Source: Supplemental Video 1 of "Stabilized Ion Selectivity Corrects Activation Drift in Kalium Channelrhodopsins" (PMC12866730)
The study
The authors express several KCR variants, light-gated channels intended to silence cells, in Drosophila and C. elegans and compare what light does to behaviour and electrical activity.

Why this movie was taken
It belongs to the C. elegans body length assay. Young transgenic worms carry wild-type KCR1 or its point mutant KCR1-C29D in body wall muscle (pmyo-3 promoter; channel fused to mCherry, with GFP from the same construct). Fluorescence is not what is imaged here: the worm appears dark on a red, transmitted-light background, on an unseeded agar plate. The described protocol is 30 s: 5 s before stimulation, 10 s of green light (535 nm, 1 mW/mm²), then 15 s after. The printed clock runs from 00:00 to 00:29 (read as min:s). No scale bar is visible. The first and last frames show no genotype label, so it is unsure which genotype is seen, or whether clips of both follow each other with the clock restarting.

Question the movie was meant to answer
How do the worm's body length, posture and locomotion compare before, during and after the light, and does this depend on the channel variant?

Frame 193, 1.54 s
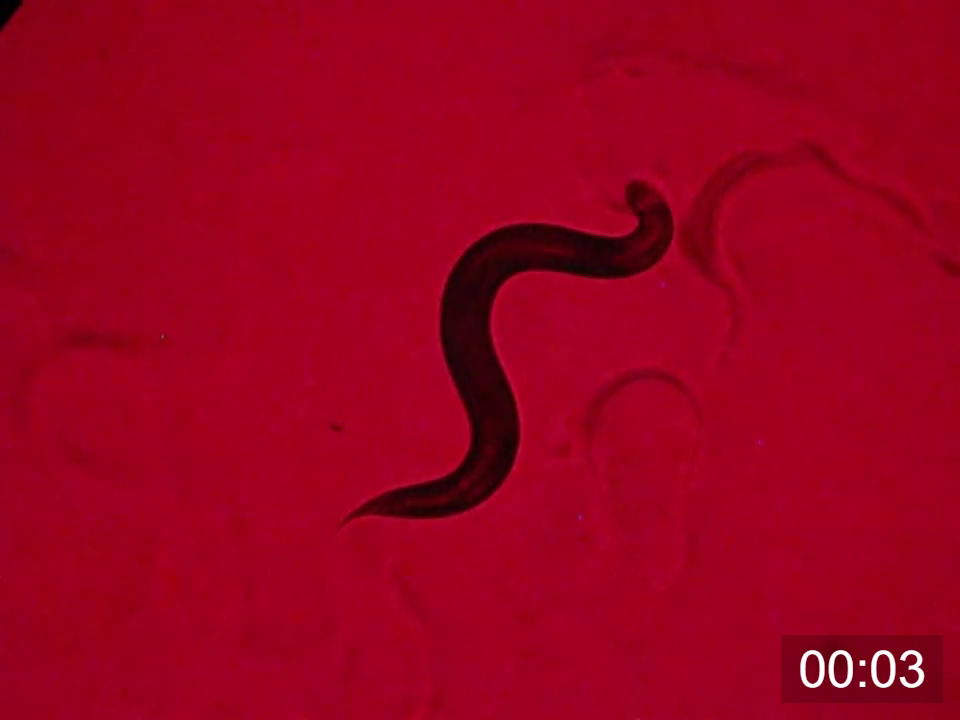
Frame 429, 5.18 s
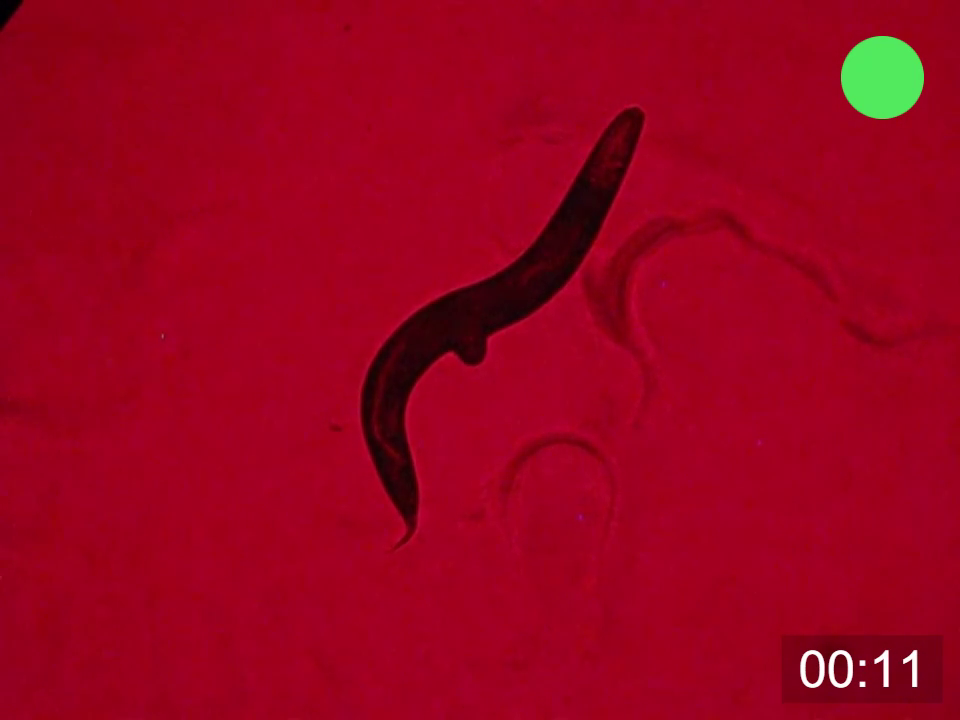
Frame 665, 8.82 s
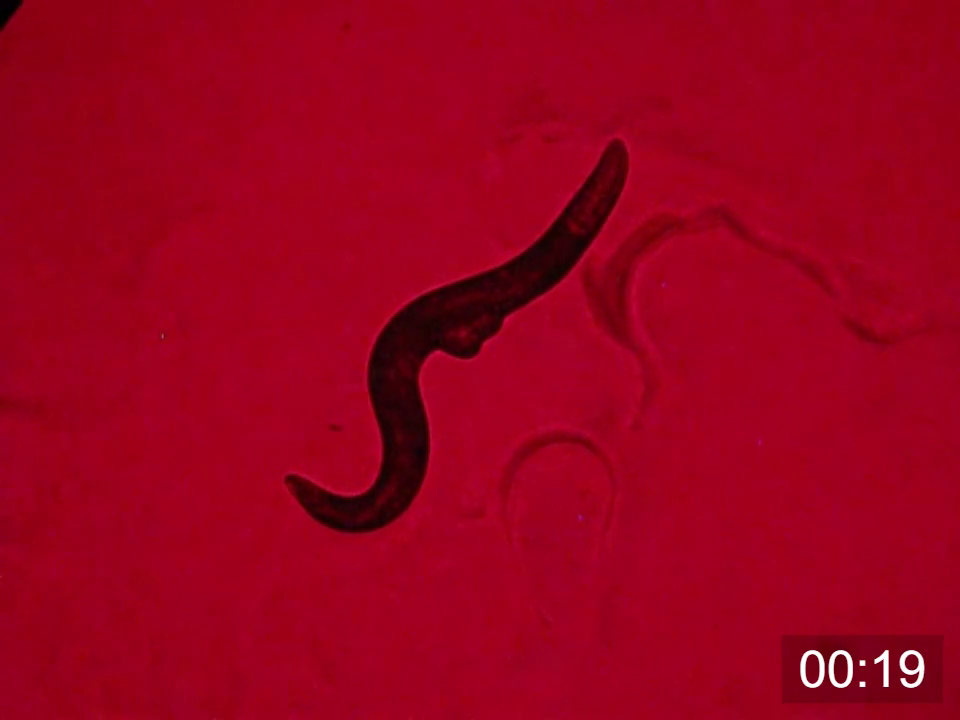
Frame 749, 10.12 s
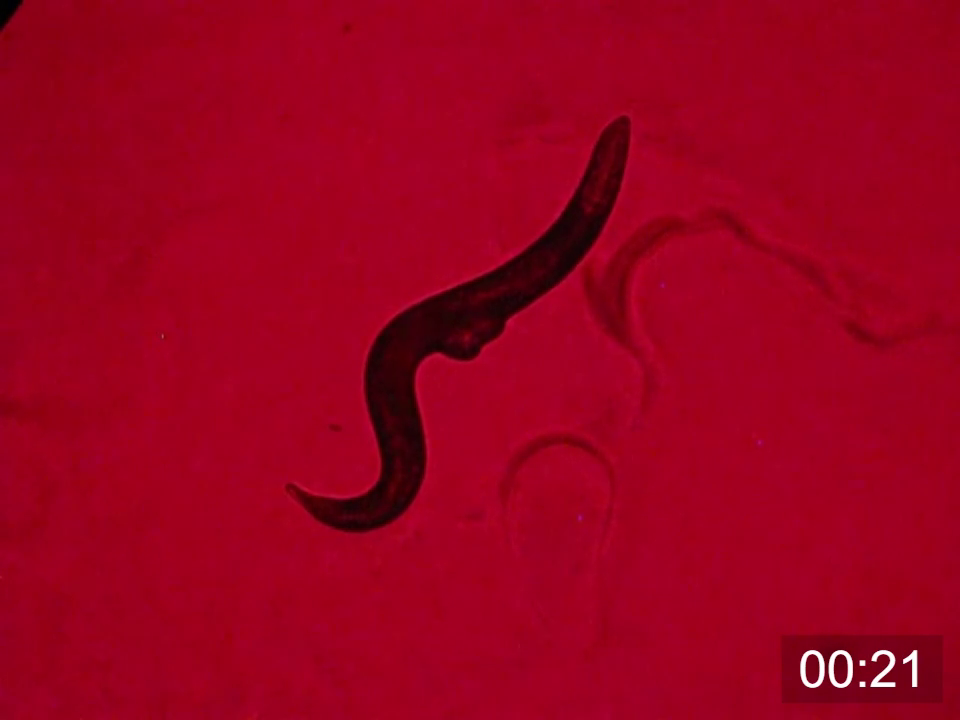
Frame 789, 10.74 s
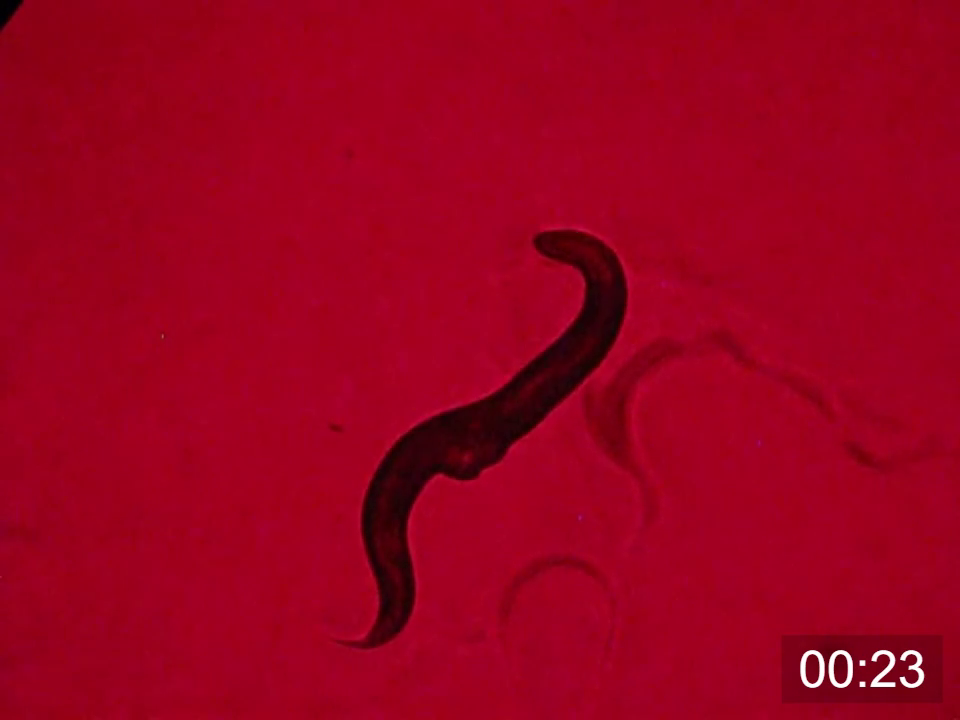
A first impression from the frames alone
Two eggs expelled one after the other during the light pulse. Seen: a rounded lobe appears abruptly at midbody between 00:10 and 00:11, a second near 00:13, and two touching ovals stay on the agar when the worm leaves. Both appear only after seconds of shortening, none appears in the pre-light or post-light parts of this clip, and the C29D worm lays none. Established: laying is usually suppressed without food, and myo-3 is also active in vulval muscle. Inference: rising internal pressure or direct vulval muscle excitation may have crossed an expulsion threshold, so egg release could be a second readout of the channel's excitatory action. Spontaneous laying of a paired burst remains possible, and the C29D worm may simply have carried fewer eggs.

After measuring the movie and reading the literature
Light-contracted worm pushes out two eggs
In the one filmed worm carrying the unmodified channel, two eggs came out about two and a half seconds apart while light made its muscles contract; the source paper itself says this contraction shows up as egg laying, and similar muscle-forced egg ejection is already in print.

A worm carrying wild-type KCR1 in its muscles first relaxes under green light and then contracts. While contracted it pushes out two eggs. This is one worm (1 of 1 KCR1 clip; title card), and no retinal-free movie or egg count exists to test the cause.

The observation is real. At frame 421, about 5.9 s after the light marker comes on, a lobe appears at midbody within one sampled interval (0.13 s). A second joins it at frames 489-493, about 2.4 s later. Nothing further emerges, and two touching ovals are left behind when the worm crawls off. Their size relative to the worm fits eggs, although there is no scale bar.

The worm's length rises to 1.04 of its starting value, is at 0.92 just before the first egg and ends the light at 0.88. Release trails the start of shortening by about four seconds, and the deepest contraction yields no third egg. The single C29D worm stays elongated, and the same detector finds no sudden lobe and nothing new left behind. Eggs inside cannot be counted, so this contrast is only suggestive.

The most likely cause is light-driven muscle depolarisation as wild-type KCR1 becomes less selective for potassium. Retinal-dependent contraction is plotted in Figure 5E and Supplemental Figure 6. Whether body wall muscle squeezes the eggs out, or vulval muscle, where myo-3 is also active, opens the way, is untested. A spontaneous burst is the main rival. Worms do lay in bursts, but they halt laying without food, and the described plate was bare.

The finding is not new. The source text says of wild-type KCR1 that persistent contraction was 'manifesting as egg laying'. The first reader reached the authors' own reading independently. I found no count of eggs or time for them in the paper.

The wider phenomenon is also in print. Worms with the light receptor LITE-1 under the same promoter eject eggs during X-ray pulses, five of ten against none of ten wild-type worms, and that paper cites the same under ultraviolet. Worms with the same receptor in muscle contract and eject eggs within ten seconds of a chemical stimulus. Repeated channelrhodopsin contraction even ruptures the vulva and ejects eggs.

What remains open is modest: whether release has a threshold in shortening, and which muscle sets it. Counting eggs against body length in many recordings, with retinal-free controls, would answer the first; restricting the channel to either muscle, the second. I score the finding low because it is correct, ordinary and already reported.

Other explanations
1. Spontaneous paired burst on a bare plate, coincident with light: about 12%. For: spontaneous active phases release 3-5 eggs in about 2 min roughly every 20 min, and one worm cannot exclude it. Against: worms halt laying without food, both events fall in the contracted phase, and the authors report egg laying as a consequence of contraction.
2. Generic response to light, heat or transfer, not to the channel: about 3%. Against: the C29D worm had the same protocol and laid none (n=1). No retinal-free movie exists to test it.
3. Debris, artefact or prolapse instead of eggs: under 1%. Against: two separate ovals remain on the agar.
4. Within the leading explanation: pressure alone versus vulval muscle alone. The delay after shortening begins fits either; no test in this movie.
5. C29D worm had fewer eggs: possible, as uterine eggs cannot be counted in this contrast, so the between-clip contrast is weak by itself.

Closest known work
PMC12866730 (source, opened): same statement; no egg counts or times found.
Nearest outside paper, PMC10450342 (opened): pmyo-3::LITE-1 worms paralyse and eject eggs during a 15 s X-ray pulse, 5 of 10 versus 0 of 10 wild type, with one pictured worm ejecting two eggs; it cites earlier UV work (Edwards 2008, Bhatla 2015, Gong 2016; not opened) with the same outcome. Same promoter, output and timescale; different actuator and stimulus, and done on food.
PMC13419714 (opened): pmyo-3::LITE-1 worms contract by about 14.8% and eject eggs within ten seconds of diacetyl; wild type does not.
PMC11317515 (opened): myo-3p::ChR2(C128S;H134R) contractions cause vulval rupture with egg and germline ejection in 30-40% of worms; repeated and damaging.
PMC5142809 (opened): light activation of HSN neurons makes worms lay (five eggs in 30 s). Different cells; gives normal pattern and food dependence.
PMC5794093, PMC4569695, PMC11043423 (opened, searched for egg/vulva): no worm egg-laying result in the passages returned.
Left as new: only the latency (5.9 and 8.2 s) and the body length at release in one worm.

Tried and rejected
Posture change as the source of the bumps: the same detector on the C29D clip gives only gradual tail bending, no step. Eggs left in the C29D clip: only one debris particle, there from the start of that clip. An earlier draft inferred the genotype of the first clip from its length curve; the title card settles it. Part of the a check script stopped on a missing frame number; the post-light check was redone in a check. Skeleton length is invalid where the C29D worm loops on itself (about clock 19-23 s) and at the last KCR1 frames; these were not used. Length falls slightly after each egg (0.920 to 0.904, 0.896 to 0.886), but it was falling already, so I draw nothing from it. Uterine eggs, internal pressure and vulval muscle activity cannot be measured here.

